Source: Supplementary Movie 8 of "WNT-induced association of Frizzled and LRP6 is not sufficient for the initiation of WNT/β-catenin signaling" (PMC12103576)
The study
The authors use energy-transfer assays, signalling readouts, RNA sequencing and single-molecule microscopy to test how different WNT proteins act on FZD and LRP6 at the cell surface.

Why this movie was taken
It belongs to a set comparing untreated cells with cells early or late after WNT-3A or WNT-16B. Living CHO-K1 cells transiently express SNAP-FZD5 (labelled with SiR-647) and Halo-LRP6 (labelled with R110) at low density and were filmed by two-colour TIRF microscopy at 37 °C. Here they received 100 nM WNT-16B, early time-point (within 10 min). This is not the raw fluorescence but the computed single-particle tracks from Supplementary Movie 7, on white: magenta, FZD5; green, LRP6; blue, co-locomotion of the two. Single panel. Images were acquired every 33 ms, 400 per sequence; this file has 100 frames, so its exact frame interval is unsure. Playback is stated to be real time. No clock or scale bar is visible in the frames supplied.

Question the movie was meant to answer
How do single FZD5 and LRP6 molecules move at the membrane soon after WNT-16B is added, and do they move together?

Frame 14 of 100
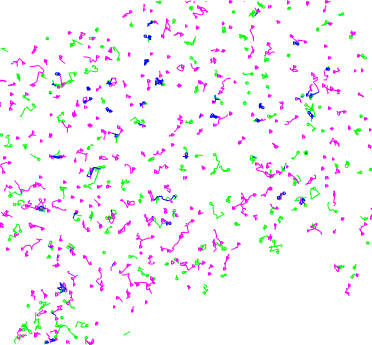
The system is the lower plasma membrane of a living CHO-K1 cell, where two WNT receptors diffuse in the lipid bilayer. FZD5 spans the membrane seven times and grips a WNT's lipid-bearing part with its outer cysteine-rich domain, while LRP6, a single-pass co-receptor, can bind another face of the ligand. In canonical signalling, known best from WNT-3A, the ligand bridges the two, Dishevelled and Axin gather beneath them, and β-catenin is spared from destruction. The experiment asks whether WNT-16B, added within the last 10 minutes, makes single receptors travel together.

At this point most FZD5 and LRP6 molecules still move separately, with FZD5 tracks the more numerous across the cell's footprint. Within each receptor population some tracks are tight knots and others extended paths, suggesting a mix of confined and freer diffusion, although short tracks also look compact. About ten pairs were already together in the first frame. A few dozen tracks now carry a shared stretch, but only about 20 pairs are moving together at this moment; the rest is past pairing kept in the path. Several pairs stay in small patches, perhaps held by cytoskeleton, scaffolds or clathrin structures, while a few travel further together. Shared movement suggests association but cannot prove direct contact, and pairs present from the start may be preformed or chance encounters.

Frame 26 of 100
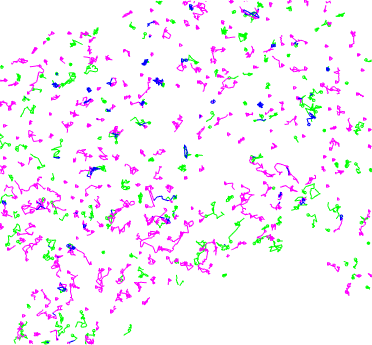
FZD5 and LRP6 keep meeting and separating while the number moving together at any moment stays near 20, which looks more like turnover of pairs than build-up. Some shared segments are new: beside the lower lobe of the footprint, a long FZD5 path joins a compact LRP6 patch and continues there as co-locomotion, as expected if a diffusing FZD5 met a nearly stationary LRP6. Other pairings end. Near the centre, the LRP6 that had run with FZD5 along a wavy path drops out, and FZD5 carries on alone; the shared stretch stays drawn as a record of the past.

A subset lasts throughout. Several pairs keep retracing the same tiny patches, so their partners are probably both trapped by a scaffold, the actin meshwork or a clathrin structure. One pair instead shuttles along a narrow strip, suggesting a corridor-like barrier. Meanwhile many unpaired FZD5 paths have lengthened, so most of this receptor pool remains mobile. WNT-16B could stabilise the longer-lived pairs, but shared confinement alone would also prolong co-movement.

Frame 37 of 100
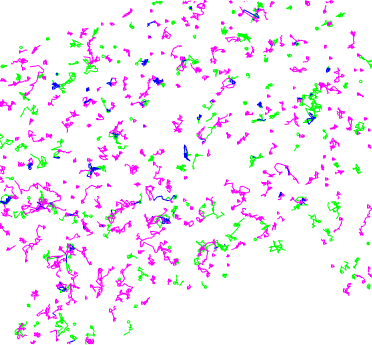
Several FZD5–LRP6 encounters form and end within this interval, with starts and endings nearly equal and slightly under 20 pairs moving together at once. Near the lower edge of the footprint, FZD5 and LRP6 co-move in one small spot for about three frames before LRP6 drops out. Left of centre, a pair shares a short stretch for two frames, then both receptors stay tracked apart, so these partners really separated. In the lower lobe, the straight shared segment is a single long step: FZD5 and LRP6 are paired for only two frames before LRP6 moves off alone. Such two-frame contacts fit chance encounters or weak binding better than a stable complex.

Other pairs persist in the upper membrane, still knotted in the same patches. The pair in the narrow strip has pushed slightly past its lower end, so any barrier there is probably leaky. Brief and long-lived pairs thus coexist, as expected if chance or weak contacts mix with stabilised or co-trapped complexes; WNT-16B's contribution remains unresolved.

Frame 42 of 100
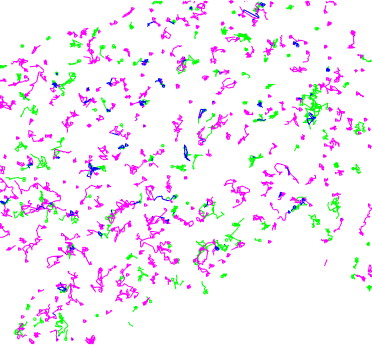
FZD5 and LRP6 form new pairs while older ones are lost, so turnover continues with no rise in the total. Above the narrow-strip pair, LRP6 first moves alone, then it and FZD5 travel together and lengthen their shared path, a more convincing association than two molecules sharing one spot. Just left of the strip, another brief contact becomes a shared path within a few frames.

One of the longest-lasting confined pairs, in the upper membrane, vanishes, and a compact LRP6 patch right beside it soon gains FZD5. A local trap could favour repeated encounters there, although the tracker may also have lost and relinked the same molecules.

Pairing now and pairing before must be kept apart: a shared stretch stays in a receptor's path after the partners part, as in the wavy one near the centre, whose FZD5 moved on long ago, whereas the markers at the path ends show which receptors are together at this moment. WNT-16B's effect still needs the untreated comparison.

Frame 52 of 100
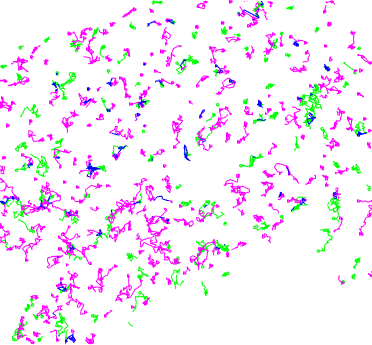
FZD5 and LRP6 keep exchanging partners, with about 15 pairs moving together at once, no more than before. At the base of the lower lobe, LRP6 first extends its path alone, then meets FZD5, and their shared path spreads over the following frames. On the right side of the footprint, another pair forms beside a compact LRP6 patch and moves along its edge. Farther left, FZD5 and LRP6 add a new shared branch, showing that this pair is still mobile.

Losses offset these gains. The pair above the narrow strip ends when its LRP6 path vanishes, leaving a shared segment that then barely changes. In the strip itself, no new shared steps are added, so what remains there records earlier co-movement. Near the centre, an LRP6 resting at the end of the old wavy path disappears, long after FZD5 had left that stretch, so this is loss of a single receptor and not the end of a pair. LRP6 bleaching, missed detection or internalisation could explain such losses, and they do not show unbinding. WNT-16B may stabilise some encounters, but the steady turnover alone does not show it.

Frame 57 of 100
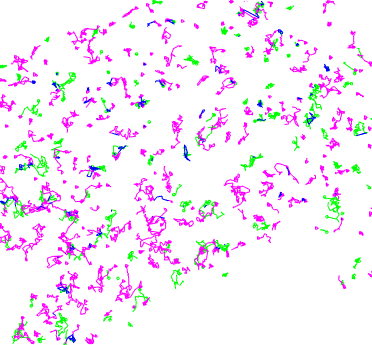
FZD5 and LRP6 keep trading partners, but pairings now end more often than they begin, so slightly fewer molecules move together than before. A new pair appears in the upper left and lasts several frames, and another arises in the lower left near the end. Farther left, LRP6 extends its path alone and then shares a fresh stretch with FZD5 beside an older shared segment. The earlier FZD5 there dropped out one frame before, so this may be the same molecule found again or a second FZD5 in one membrane neighbourhood.

Losses come from either side. Near the centre-left, FZD5 and LRP6 meet again in a compact knot for about one frame, then the long FZD5 path and the LRP6 at that end vanish together; a different LRP6, at the other end of that path, keeps a short shared tip from an earlier contact. On the right, a pair instead loses its LRP6 track and FZD5 persists. These abrupt, whole-path losses fit bleaching or missed detection better than gradual drifting apart, so they say little about unbinding or WNT-16B's hold on the pair.

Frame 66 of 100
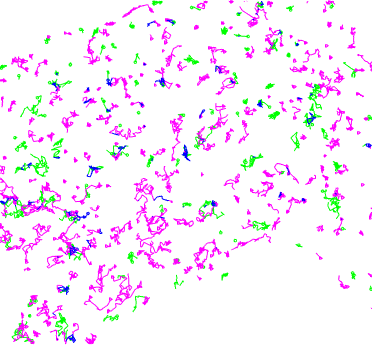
FZD5 and LRP6 still pair in two ways, one confined and one mobile, with only about ten pairs moving together at once. In the left membrane, a compact pair leaves its patch and travels sideways, its shared path lengthening over several frames. Both receptors moving on together supports association better than co-trapping. Just below it, another pair only thickens its knot, and right of centre FZD5 joins the rim of a looping LRP6 path and stays there, as expected if a scaffold or actin compartment holds both.

In the narrow strip, co-movement restarts. No shared step had been added there for about 20 frames; now a newly tracked FZD5 arrives, and it and LRP6 move together within the strip. A compartment that keeps LRP6 in place would favour such re-encounters.

Elsewhere, a confined upper pair ends because its LRP6 disappears, leaving FZD5 with a short piece of the past shared path. On the right, one compact pair vanishes whole and an LRP6 that had already lost its partner drops out, while another pair forms at the margin. A long LRP6 path also drops out whole, probably by bleaching or lost detection. WNT-16B's share in the mobile pairs remains untested here.

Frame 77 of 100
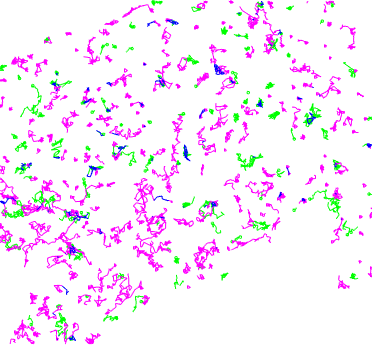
FZD5 and LRP6 now gain most of their new shared movement inside small patches, and co-movement is at about its lowest, with roughly ten pairs or fewer moving at once while both receptor populations thin. In the upper membrane, a small shared track grows into a dense knot late in the interval, so both receptors keep moving together within one confined area. On the far left, a long looping LRP6 path drops out and the neighbouring pair's knot then fills in. On the right, a compact LRP6 patch gains a shared segment beside an FZD5 that was already there. A scaffold, actin compartment or clathrin structure could hold such partners, with or without WNT-16B bridging them.

Mobile pairing is rarer: left of centre, FZD5 and LRP6 meet, lay down a fresh shared path for about four frames, and LRP6 is then left alone. The pair that travelled sideways comes apart at the end of its run: LRP6 stays there alone, co-moves with FZD5 again for about two frames nearby, and is then alone once more. Mobile association here is therefore brief and perhaps repeated.

Losses again offset gains. Above the lower lobe, a confined pair abruptly shrinks to a short shared segment attached to FZD5 as its LRP6 path vanishes, so bleaching or missed detection remains more likely than visible separation.

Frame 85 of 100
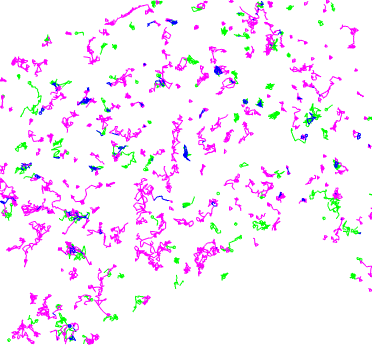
FZD5 and LRP6 form a small burst of new pairs, with more visible starts than complete losses, though this is too brief to show accumulation. On the right, LRP6 lengthens its path alone, then meets FZD5, and together they trace tight loops. Slowing or trapping on association would produce that change, but so would entry into an actin- or scaffold-bounded patch. On the left, two more LRP6 paths gain FZD5 at their ends; upper right of centre, FZD5 joins a compact LRP6 patch. Such encounters fit diffusion bringing partners together, with or without a WNT-16B bridge.

Established pairs in the upper and upper-left membrane mainly fill in their knots, so their co-movement continues within confined areas. Meanwhile, a short shared path above the lower lobe disappears with its FZD5 track, while the pair right of the lower centre loses its surrounding LRP6 path at once. Bleaching or missed detection explains these losses more readily than visible separation.

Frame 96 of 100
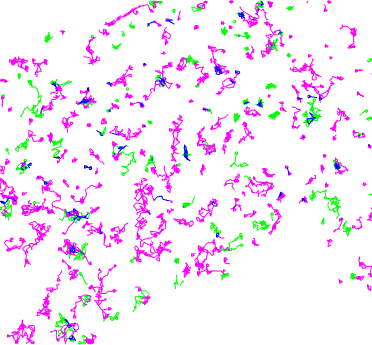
FZD5 and LRP6 keep swapping partners, and the small burst of starts did not build into a lasting rise: pairs formed and lost balance, with about ten moving together at once. At the top, a compact LRP6 patch gains FZD5 and their shared path thickens into a knot, consistent with a local trap. Below centre, LRP6 extends alone before sharing its tip with FZD5 for two frames, as expected for a diffusive encounter, and is then lost.

Near the centre, a shared track disappears, then separately tracked LRP6 and FZD5 appear close by and briefly co-move. On the left, a confined pair is also replaced by a short shared track. Such spots could favour re-encounter, though relinking of the same molecules is equally possible.

On the right, the looping pair from the last interval visibly comes apart. LRP6 leaves the compact FZD5 knot and wanders away alone for about eight frames while FZD5 stays behind, then returns and co-moves with FZD5 for about two frames before its long path vanishes and FZD5 is left. This is separation and re-encounter, not bleaching, and it suits a weak or indirect contact in which FZD5 is held in place and LRP6 visits.

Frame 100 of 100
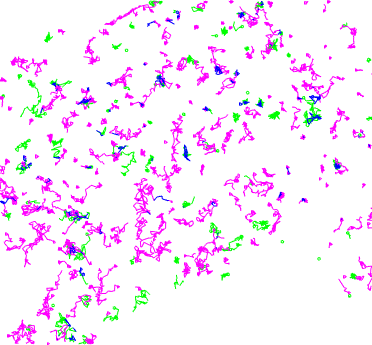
FZD5 and LRP6 end the movie still exchanging partners. Slightly more pairs move together than in the preceding frames, but fewer than at the start. Beside the lower lobe, an LRP6 moving alone gains FZD5 and they continue together for several frames. Near the top, another pair forms from a small LRP6 track. On the right, shared steps spread within and just above an LRP6 patch, as expected if a membrane compartment favours repeated contact.

Below centre, FZD5 touches a compact LRP6 patch for only about two frames, then the shared part shrinks while both receptors remain tracked, so these two did separate. On the left, an LRP6 escapes from the edge of a compact patch where it had once moved with FZD5, showing that such patches can be left. The long unpaired LRP6 path on the right vanishes whole, probably by bleaching or lost detection.

Soon after WNT-16B, therefore, most receptors move unpaired, while a minority co-move briefly or within small patches. The matching untreated sequence shows a similar minority, so this movie gives no sign that WNT-16B adds to it.

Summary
FZD5 and LRP6 diffuse in the lower plasma membrane of a living CHO-K1 cell. In canonical signalling, known best from WNT-3A, a ligand bridges them so that Dishevelled and Axin gather beneath and β-catenin is spared. This sequence, within 10 minutes of WNT-16B, lasts only seconds: each frame appears to add one step to every path, so the 100 frames are probably consecutive, about 3.3 s at 33 ms.

About ten pairs were together in the first frame, and about 20 moved together at once by frame 14. Pairs then formed and ended throughout. The number co-moving fell to roughly ten by frames 66–77, as LRP6 and, less steeply, FZD5 tracks were lost, and recovered slightly by frame 100; co-moving pairs made up about 2–5% of moving tracks throughout. A few dozen shared stretches stayed visible because paths keep past pairing. Confined pairs filled small patches, notably at frames 77–85, while a minority travelled together, as at frame 66. Some partners clearly separated, as at frames 37 and 96. Whole-track losses probably reflect bleaching, since the raw fluorescence of both receptors fades, or missed detection.

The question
Soon after WNT-16B, FZD5 and LRP6 move mostly independently, by a mix of confined and more extended motion (frames 14, 57 and 100). A minority move together, usually briefly or within small patches (frames 42, 85 and 100), and sometimes over a longer path (frame 66).

The companion track movies argue against a visible WNT-16B effect. Averaged over each sequence, co-moving pairs are about 4% of moving tracks here, 5% in untreated cells, 6% late after WNT-16B, and 5% for LRP6 with the unrelated β2 adrenergic receptor, but about 13% early after WNT-3A. Co-movements lasting 20 frames or more are 8% of those seen here, 7% untreated and 27% with WNT-3A. Most pairs here therefore look like chance or shared confinement. This is one sequence per condition, with different receptor densities, so a small effect is not excluded. Weak binding could contribute: in other cells Wnt16 had the weakest Frizzled affinities of the three WNTs compared (PMC12153800).

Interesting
First, an LRP6 on the right joins a confined FZD5, leaves, wanders alone for about eight frames and returns (frames 85–96). I am fairly sure of the separation; that the returning LRP6 is the same one rests on the tracking. Comparing dwell times and return rates with untreated and WNT-3A cells would show whether ligand slows departure.

Second, FZD5 and LRP6 repeatedly co-move in one right-hand membrane region (frames 14–100), and in a narrow strip near the centre shared movement stops after about frame 40 and resumes at frame 61–62 when a newly tracked FZD5 arrives. Local compartments may promote re-encounter. Confidence is moderate for recurrence, low for mechanism, since relinking could mimic it. Comparing encounter maps with randomised tracks, and co-imaging actin, would help.

Third, FZD5 lays down a nearly straight path along the upper-left cell margin, most of it by frame 60, and a second FZD5 track later meets its lower end. The edge or cortical actin may guide it, but linking of several molecules is possible; confidence is low. Sparser labelling with membrane and actin markers could show whether edge-parallel motion is common.

